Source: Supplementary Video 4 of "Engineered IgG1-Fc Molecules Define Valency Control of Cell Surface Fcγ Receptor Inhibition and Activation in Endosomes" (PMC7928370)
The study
The authors use engineered IgG1 Fc molecules carrying different numbers of Fc domains to ask how the number of Fcγ receptors engaged affects receptor behaviour and signalling in human THP-1 monocytic cells differentiated toward macrophages with PMA. Syk is a cytosolic kinase whose recruitment to phosphorylated receptors is used as a readout of activation.

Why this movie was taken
It is the monomeric Fc (rFc) case in a set of three matching movies, one per Fc molecule. A living THP-1 cell expressing Syk-mScarlet was treated with a saturating dose (100 µg/ml) of rFc labelled with AF488, which docks to Fcγ receptors. Imaging is by TIRF, which shows the adherent plasma membrane and a thin layer of cytoplasm next to it. Three panels show the same field: left, rFc-AF488 (grey); middle, Syk-mScarlet (grey); right, merge with rFc green and Syk magenta. 100 frames, 0.120 s apart, about 12 s in all. Scale bar 5 µm (right panel).

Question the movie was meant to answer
How do Syk and receptor-docked rFc behave at the adherent membrane, and is there any spatial relationship between them?

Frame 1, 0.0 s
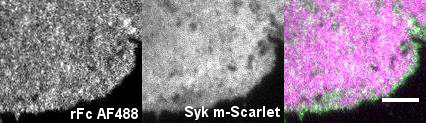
A macrophage-like THP-1 cell is pressed against the coverslip, and its Fcγ receptors are displayed on the adherent membrane. From other work, the high-affinity receptor FcγRI holds monomeric IgG Fc well. When receptors are clustered, Src-family kinases phosphorylate the ITAM tyrosines on their signalling chains, and cytosolic Syk docks there through its paired SH2 domains. A single rFc should occupy one receptor without cross-linking it to others, so this movie asks whether occupancy alone gathers receptors or draws Syk to them.

At this moment the receptors carrying rFc are spread over the whole adherent membrane as a dense, fine grain, with a few brighter specks and one brighter patch at the cell margin, perhaps a membrane fold. Syk looks mostly cytosolic: it forms a smooth haze without distinct puncta, interrupted by dark holes, probably organelles or vesicles that exclude cytosol, or places where the membrane lifts away. The outermost rim and small spikes carry rFc but little Syk, as expected if the edge is mostly membrane enclosing very little cytoplasm. Overlap in the interior therefore doesn't demonstrate binding, since both molecules are abundant there. Nothing here shows Syk concentrating at receptors; later frames must show whether any specks persist, move or acquire Syk.

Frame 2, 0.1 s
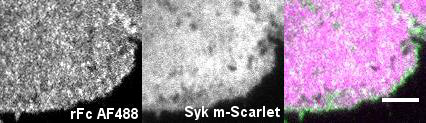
The cell shows no sign of recruiting Syk to rFc-bearing receptors over this 0.12 s. The Syk haze brightens by about 14% across almost the whole footprint without gathering into puncta, and rFc brightens by the same fraction. Docking at activated receptors should be local and confined to Syk, so a shift in illumination or display scaling is the likelier cause.

The holes in the Syk layer keep their places and shapes. Free cytosolic protein of this size should diffuse across a micrometre-wide gap well within one frame, so something must be physically keeping Syk out. Several holes still carry rFc, which fits an organelle displacing cytosol above attached membrane. At least one, near the curved margin, is poor in both, so the membrane may be lifted there.

Roughly half of the fine rFc texture carries over between the two frames, and the rim and its spikes stay put. The half that changes could be singly occupied receptors diffusing a few tenths of a micrometre, but camera noise would look similar, so two frames cannot establish mobility.

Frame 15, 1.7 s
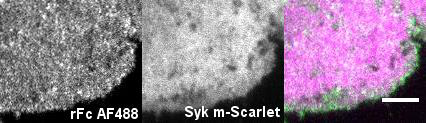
The receptors carrying rFc are still dispersed, and the cell has not gathered Syk around them after 1.6 s. The rFc grain does not coarsen into growing clusters. Part of it changes from frame to frame, which could be singly occupied receptors moving or noise, but many small specks already hold their places. Some rFc is therefore held still or moves very little, by confined receptors, membrane shape or contact with the glass.

The clearest change is in Syk at the thin edge. Syk near the lower and curved margins dims by about 15% relative to the deep interior, while rFc there changes much less. The whole Syk signal also falls steadily by about 7% after its initial step, as expected from bleaching. The thin periphery probably lies entirely within the illuminated layer and bleaches faster than unbleached Syk can diffuse in from the thicker cell body, which fits a mobile cytosolic pool; slight thinning of the edge is the alternative.

Small sites near the curved margin stay poor in both rFc and Syk, which strengthens the idea that the membrane lifts from the glass there. Other Syk holes still carry rFc, so an organelle probably displaces the cytosol.

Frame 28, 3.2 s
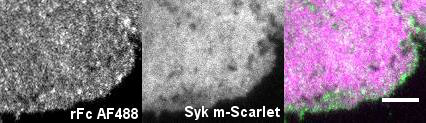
The receptors carrying rFc remain dispersed, and the cell still shows no Syk recruitment after 3.2 s. Much of the rFc texture persists through this 1.5 s beneath the frame-to-frame flicker, including bright specks in the interior and small rFc-poor spots just inside the lower margin. These poor spots lie within the band where Syk is also dim, so the membrane there is probably lifted slightly or pushed up by something beneath it. Such steadiness shows that the cell is not sliding as a whole, and that the flicker alone is poor evidence for receptor diffusion.

Syk along the margins has stopped losing ground to the interior. That plateau fits bleaching in the thin edge balanced by Syk diffusing in from the cell body, rather than continued thinning or retraction.

At the notch in the curved margin, the rFc patch brightens by roughly a tenth from about 2 s and stays brighter. It would be the best candidate for a receptor cluster, yet no Syk punctum accompanies it, and Syk is sparse at this edge. A fold stacking extra membrane, with little cytosol inside, explains this more simply than activated receptors.

Most interior Syk holes persist, consistent with slow-moving organelles excluding cytosol.

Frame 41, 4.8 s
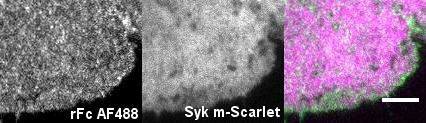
Receptors carrying rFc still show no sign of gathering, and Syk remains an even cytosolic haze 4.8 s in. Two loose rFc-rich zones in the interior, a micrometre or two across, hold roughly the same places. The lower one has been brighter than its surroundings since the start; the upper one has become gradually clearer. Each contains small specks that recur in place beneath the flicker. Neither zone tightens or gains a Syk punctum, so they are more likely membrane lying closer to the glass, uneven illumination or slightly denser receptors than signalling clusters.

The sharpest Syk hole, a few micrometres inside the curved margin, is also poor in rFc through this interval. Membrane there has probably lifted away from the glass, so the organelle explanation suits only the holes that retain rFc.

Along the lower margin, Syk stays dim where rFc is present, so this probably remains thin peripheral cytoplasm. The rFc patch at the notch also persists without matching Syk, still favouring a membrane fold.

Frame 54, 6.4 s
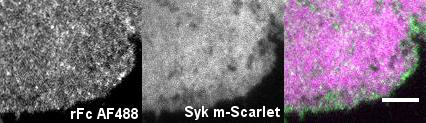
The receptors carrying rFc stay dispersed and Syk stays in an even cytosolic haze, with no punctum forming through 6.4 s. The two rFc-rich interior zones keep their places, and some of the specks within them do too; one in the lower zone has scarcely moved since the start. If receptors diffuse at a few tenths of a square micrometre per second, as many membrane proteins do, a purely random excess 1–2 µm wide should blur within a second or two. Something fixed, such as membrane height, illumination or partial confinement of receptors, therefore more likely maintains the zones and specks.

The rFc patch at the notch weakens slightly around 6.2–6.4 s, within its usual fluctuation and still without Syk, so this is not dispersal. Along the lower and curved margins, rFc is slowly dimming relative to the deep interior, while Syk there holds steady. A thinning edge should dim Syk as well, so uneven bleaching or illumination of the bound rFc is more likely. The sharp interior Syk hole holds its position, so whatever excludes Syk there is nearly immobile on this timescale.

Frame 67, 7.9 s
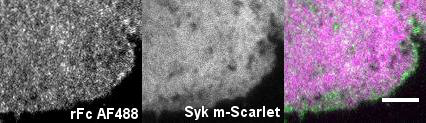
The receptors carrying rFc still do not gather overall, and Syk remains a cytosolic haze without a clear punctum through 7.9 s. A small rFc speck in the lower interior flickers in brightness but stays at the same place throughout this 1.5 s, as it has since the first frame, and so does another within the lower rFc-rich zone. Freely diffusing single receptors would have wandered off long ago, so these spots are probably confined receptors, a shallow pit or membrane fold, or rFc stuck to the glass. In other macrophages, resting FcγRI already sits in nanoclusters about 70 nm in radius (PMC5379948), too small to resolve here, so a fixed speck need not mean that rFc gathered receptors. Neither speck gains a matching Syk punctum, so neither looks like an active signalling site.

The rFc patch at the notch persists. It remains poor in Syk, as does the thin lower margin, and the main Syk holes barely move, consistent with a stably attached cell.

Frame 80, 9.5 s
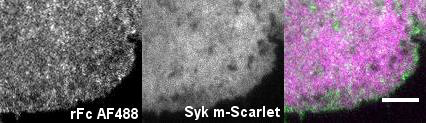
A single Syk punctum now appears, but not where rFc is concentrated. At about 8.0–8.2 s it steps up within a frame or two in the lower interior, between the sharpest Syk hole and the edge of the cell. It is about 0.4 µm across, roughly 30% brighter than the surrounding haze, and still there at 9.5 s. The rFc signal beneath it is ordinary before and after, so this doesn't look like Syk docking at a cluster of rFc-bearing receptors. It may be a Syk-rich vesicle or aggregate entering the illuminated layer, Syk docking at another activated receptor or integrin, or an unrelated bright particle; the movie cannot tell which. Elsewhere Syk stays in its cytosolic haze, and rFc remains dispersed.

The most informative rFc site is in the upper interior, where a small speck about 50% brighter than its surroundings stays directly over a persistent Syk hole. Syk is depleted here, the opposite of what docking should produce. The site may be an endosome or membrane pit that holds rFc and displaces cytosol; an immobile receptor patch over an organelle remains possible, and the movie shows no uptake.

Both rFc-rich zones, the notch patch and the main holes persist.

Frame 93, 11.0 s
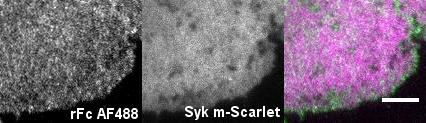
The lone Syk punctum in the lower interior persists through 11.0 s, flickering but staying within a few tenths of a micrometre, and rFc still shows no matching enrichment there. A free cytosolic kinase would disperse almost at once, so this Syk is held by something, or the spot is a fixed particle; nothing here links it to the labelled ligand. Elsewhere the receptors carrying rFc remain dispersed over an even Syk haze.

The upper interior speck remains about 40–50% brighter in rFc than its surroundings, while the Syk hole beneath it is steady. Its rFc enrichment is therefore real, not just an effect of missing Syk. A membrane pit, an endosome or a confined receptor patch over an organelle all remain possible.

Both interior rFc-rich zones become looser from about 10.2–10.4 s, without tightening or drawing in Syk, and a speck in the lower zone fades. The notch patch stays rich in rFc but poor in Syk, and Syk stays low along the lower margin, still suggesting folded membrane and thin cytoplasm.

Occupancy by monomeric Fc is thus not accompanied by visible receptor clustering or by Syk docking at rFc-rich sites here. A few Syk molecules at scattered receptors could still be hidden in the haze.

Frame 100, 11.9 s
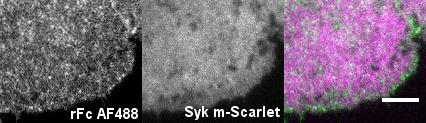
The receptors carrying rFc end the movie dispersed, with no Syk recruited to rFc-rich sites. The lone Syk punctum in the lower interior is still present at 11.9 s, almost 4 s after it appeared, and still without extra rFc.

The rFc speck in the lower interior stays within about a tenth of a micrometre of the same place for most of this 0.9 s, as it has since the first frame. Free diffusion would have carried it away, so it is held there, as a confined receptor group, a membrane pit or rFc stuck to the glass. It gains no Syk punctum, so rFc and Syk each have fixed bright sites here, but not the same ones.

The upper rFc-rich zone is recognisable again by 11.9 s, supporting a fixed cause such as membrane height or illumination. The Syk holes persist; a broad, shallow one in the lower interior only fluctuates around its usual depth.

Over 12 s, rFc and Syk overlap without appreciable local co-enrichment, consistent with receptor occupancy that does not trigger detectable Syk docking.

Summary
Fcγ receptors on this macrophage-like cell hold rFc at the adherent membrane, while Syk stays almost entirely in the cytosol. From other work, clustering of Fcγ receptors is needed for ITAM phosphorylation and Syk recruitment (PMC4789268); one rFc should not cross-link receptors.

At 0.0 s the rFc-bearing receptors form a dense, dispersed grain and Syk an even haze broken by dark holes. The fine contrast of the rFc grain stays constant through 11.9 s, so it does not coarsen. About half of its texture changes from one frame to the next, through noise or fast movement; of the part that carries over, about half still persists after 11 s. Most early specks are therefore fixed, including one in the lower interior, while only some rFc may be diffusing. During the first 1.7 s, Syk near the margins dims by about 15% relative to the interior and then levels off, probably bleaching balanced by cytosolic diffusion. At about 8.1 s a single Syk punctum appears in the lower interior and lasts to the end, with no extra rFc. The Syk holes and margin barely move, so the cell stays attached, with receptors occupied and no visible activation at rFc-rich sites.

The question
Receptor-docked rFc stays dispersed and Syk stays diffuse, with almost no local co-enrichment: Syk at the brightest 1% of interior rFc sites is only about 2% higher relative to its surroundings. They share the same footprint because both are abundant there. At the rim, the notch and some Syk holes, rFc is relatively high and Syk low, probably reflecting membrane and cytoplasm geometry rather than repulsion. The one clear Syk punctum, from about 8.1 s, is not matched by rFc.

The matching movies put this in context. In other THP-1 cells on an IgG-coated bilayer, tagged Syk concentrates strongly at IgG clusters (correlation 0.67–0.84, against about 0.12 here), so Syk-mScarlet can report recruitment. With SIF1, Syk at the brightest sites is about 10% higher, although that pattern is largely static and may include membrane geometry; with PentX no co-enrichment is evident by this measure. The movie therefore answers clearly for visible clusters, but only partly overall. Sparse docking could hide in the haze, crowding prevents single-receptor tracking, 12 s is short, and this is one cell.

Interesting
First, the Syk punctum appears within a frame or two and stays within a few tenths of a micrometre for almost 4 s. It may be a Syk-rich vesicle or aggregate, docking at another receptor or integrin, or an unrelated particle. I am confident that it appears, but not of its nature. Imaging phosphorylated ITAMs, a Syk lacking working SH2 domains and untagged cells would separate these.

Second, nearly immobile holes exclude Syk. Some retain rFc, suggesting organelles beneath attached membrane; one in the upper interior carries a speck with up to 50–70% more rFc than its surroundings, perhaps a pit or endosome; others lack both, suggesting lifted membrane. Membrane dye, organelle markers and interference reflection imaging would test this.

Third, many rFc specks stay fixed for seconds. In other macrophages, resting FcγRI already forms nanoclusters about 70 nm in radius (PMC5379948), so they could be pre-existing receptor groups, pits, closer contact with the glass or stuck rFc. The dark glass beyond the cell makes widespread sticking unlikely, but my confidence is low. Sparse labelling with single-particle tracking, actin disruption, clathrin imaging and an Fc that cannot bind receptors would help.

